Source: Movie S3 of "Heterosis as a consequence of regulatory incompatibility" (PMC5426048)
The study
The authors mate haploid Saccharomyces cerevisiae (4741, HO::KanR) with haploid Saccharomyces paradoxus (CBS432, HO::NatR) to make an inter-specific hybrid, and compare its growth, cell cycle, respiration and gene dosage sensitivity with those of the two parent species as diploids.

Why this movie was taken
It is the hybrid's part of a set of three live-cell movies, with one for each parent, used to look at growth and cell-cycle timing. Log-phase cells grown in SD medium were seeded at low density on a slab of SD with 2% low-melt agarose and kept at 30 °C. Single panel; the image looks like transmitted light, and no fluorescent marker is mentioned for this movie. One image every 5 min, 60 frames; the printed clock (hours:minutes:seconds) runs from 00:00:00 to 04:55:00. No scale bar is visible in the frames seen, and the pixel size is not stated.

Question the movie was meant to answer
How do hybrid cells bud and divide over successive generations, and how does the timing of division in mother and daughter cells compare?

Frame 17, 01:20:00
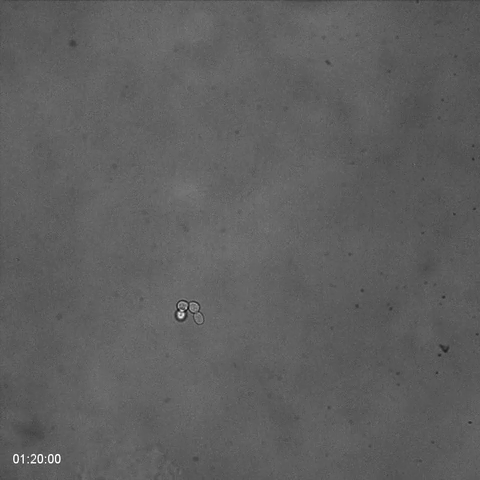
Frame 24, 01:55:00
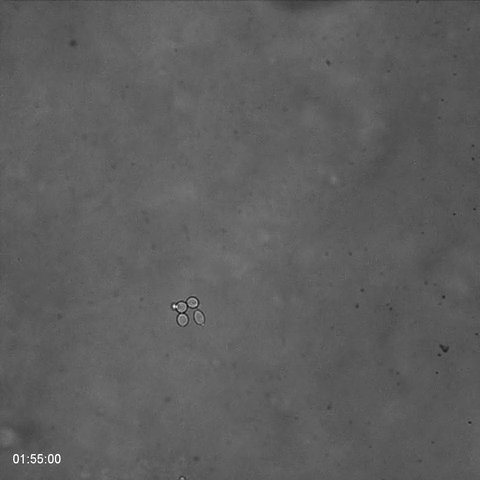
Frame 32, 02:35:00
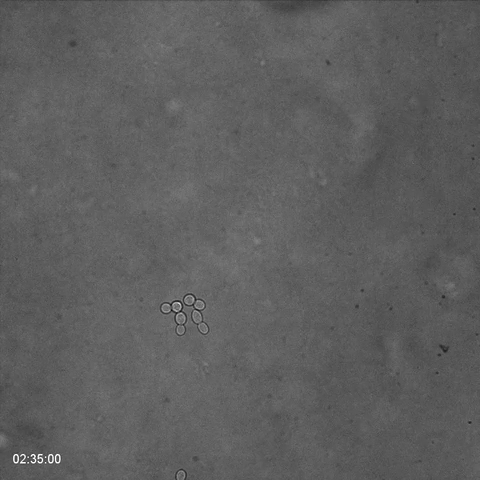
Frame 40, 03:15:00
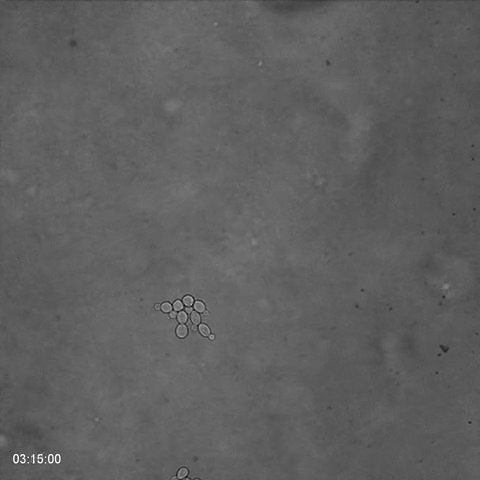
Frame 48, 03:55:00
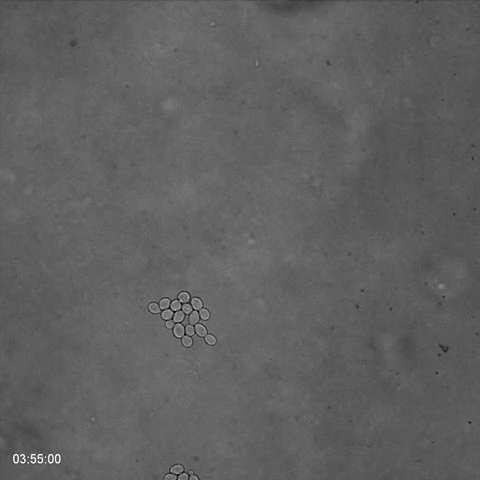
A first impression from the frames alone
Daughters bud with or before their mothers, so the usual daughter G1 delay is short or absent. Seen: the right first daughter buds 5-10 min before its mother (near 02:00). In round three the outermost left (02:55) and upper-right (03:00) youngest cells bud before any bud appears beside their mothers (03:05-03:10). The lower-right pair buds together at 03:00 and its next pair nearly together at 04:05-04:10. The left first daughter is an exception, about 20 min behind its mother. Known: S. cerevisiae daughters usually lag through small birth size and Ace2/Ash1-dependent control of Start. Inference: large buds at separation remove the size delay, and the daughter-specific program may also be weak in the hybrid. Because a daughter budding before its mother is not explained by equal size alone, mothers may have an added delay.

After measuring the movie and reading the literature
Hybrid yeast daughters bud alongside their mothers
In the one hybrid yeast colony filmed, daughters bud within about 12 minutes of their mothers in 5 of 6 measured pairs, as the source paper already says, and the impression that they often bud first comes largely from mother buds being noticed late.

What could not be tested comes first. Division and Start are unmarked in this movie, there is one colony per strain, and no mutant was filmed. So G1 length, cause and mechanism are untested here.

When an ordinary S. cerevisiae diploid divides, the small daughter waits in G1 while her mother buds again almost at once. In this hybrid colony that wait is largely missing. By first sight of a bud, daughter minus mother was +20, -5, -10, -10 to -15, +5 and -15 min in six pairs. In the S. cerevisiae movie all four daughters were later, by 25-70 min, so the same reading finds a lag where one exists. Just before the pair buds, hybrid daughters are 0.96-1.25 of their mothers' area in five pairs; two S. cerevisiae daughters are 0.62 and 0.66.

The claim that daughters bud first does not hold as a rule. Timed by when each bud reaches 50 square pixels, the lags are +9, +5, +6, 0, -4 and -12 min: two of six daughter-first. Of the three pairs the first reader named, two are mother-first at every contour cut-off and area tried and one is a tie within 3 min. Four mother buds that appeared late reached that size in 15-21 min, against 27-39 min for seven of the other eight buds, which suggests they were already growing unseen in a gap or out of focus. That is inference, and some evidence opposes it: one exposed daughter's bud took only 18 min, and at 60 square pixels three of six pairs are daughter-first.

The trait is not unique to the hybrid. Six of six S. paradoxus pairs bud within 10 min, some apparently daughter-first. One parent therefore shows the same symmetry, which partly meets the reader's own refutation test.

The authors report the main point. The caption of this movie notes 'synchronized growth in the hybrid due to loss of G1 and G2 delay in the daughter cells'. Fig. 1c and Fig. S1B plot it for 200 cells: hybrid daughters spend about 18 min unbudded and mothers about 6. A small ordinary daughter delay remains, contrary to an added mother delay. PMC8022985 later repeats the phenotype and studies Ace2 and Fkh variation; PMC2756959 gives the Ace2/Ash1 logic.

What is left is one pair of six in which a larger daughter leads by 12-15 min, with the mother's bud assigned by elimination, while another larger daughter follows her mother by size. It needs marked divisions in many pairs, binned by size.

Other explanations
1. Daughters generally bud first because mothers carry an added delay. Needs cytokinesis timing, not available. For: 4 of 6 by first sight; 3 of 6 at 60 px2. Against: 2 of 6 at 50 px2; hybrid mothers have the shorter unbudded phase in the paper (Fig. 1c, S1B). About 5%.
2. Buds of mothers simply grow faster after a truly later start, so bud size misleads. For: L1-1's exposed bud reached 50 px2 in 18 min. Against: R's bud is already a broad faint disc at f26, one frame after first sight, which fits hidden or out-of-focus growth. About 25%.
3. Weakened Ace2/Ash1 programme. Needs deletions; not run here. Equal-sized wild-type daughters still lag in S. cerevisiae (PMC2756959), which favours it; the residual hybrid daughter delay in Fig. 1c is against complete loss. About 35% as contributor.
4. Large daughters alone. For: area ratio about 0.96-1.25 in 5 pairs. Not separated from 3. About 60% as contributor.
5. Misassigned buds. Likely only for L1's 3:40 bud and the central bud; about 15% for at least one. It cannot create the absence of 25-70 min lags.
6. Clock or splice artefact. No jump in frame differences and gradual bud growth. Under 3%.

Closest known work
Nearest: PMC5426048 (source, opened): same movie and same conclusion; differs in reporting a small residual daughter delay and not daughter-first order.
PMC8022985 (opened at passages): simultaneous mother and daughter budding in S. paradoxus CBS432, G1 daughter delay in S. cerevisiae, short daughter delay in the hybrid, plus ACE2/SWI5 deletions and Fkh effects on Ace2 binding.
PMC2756959 (opened at passages): Ace2/Ash1-dependent daughter delay in S. cerevisiae; without both, equal-sized mothers and daughters behave alike.
PMC3577668 (search opening only, not opened): pole choice by diploid daughters.
Left as new: only one unreplicated pair (L1/L1-1) in which the larger daughter leads.

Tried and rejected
Two first montages used wrong crop coordinates and cut off the founders; discarded. The daughter-first rule was tested by replacing first visibility with bud size, then by changing contour cut-off and area: it fails for L/L2 and R/R1 and is a tie for R/R2. Uniqueness of the hybrid was tested against both parents: rejected, S. paradoxus shows it. 'Larger daughter leads' was compared across pairs: R/R1 goes against it. Watershed fails on some crowded or out-of-focus buds, so only contours matching the image were used. Literature searches found no report of daughter-first hybrid budding; that is not proof of absence.

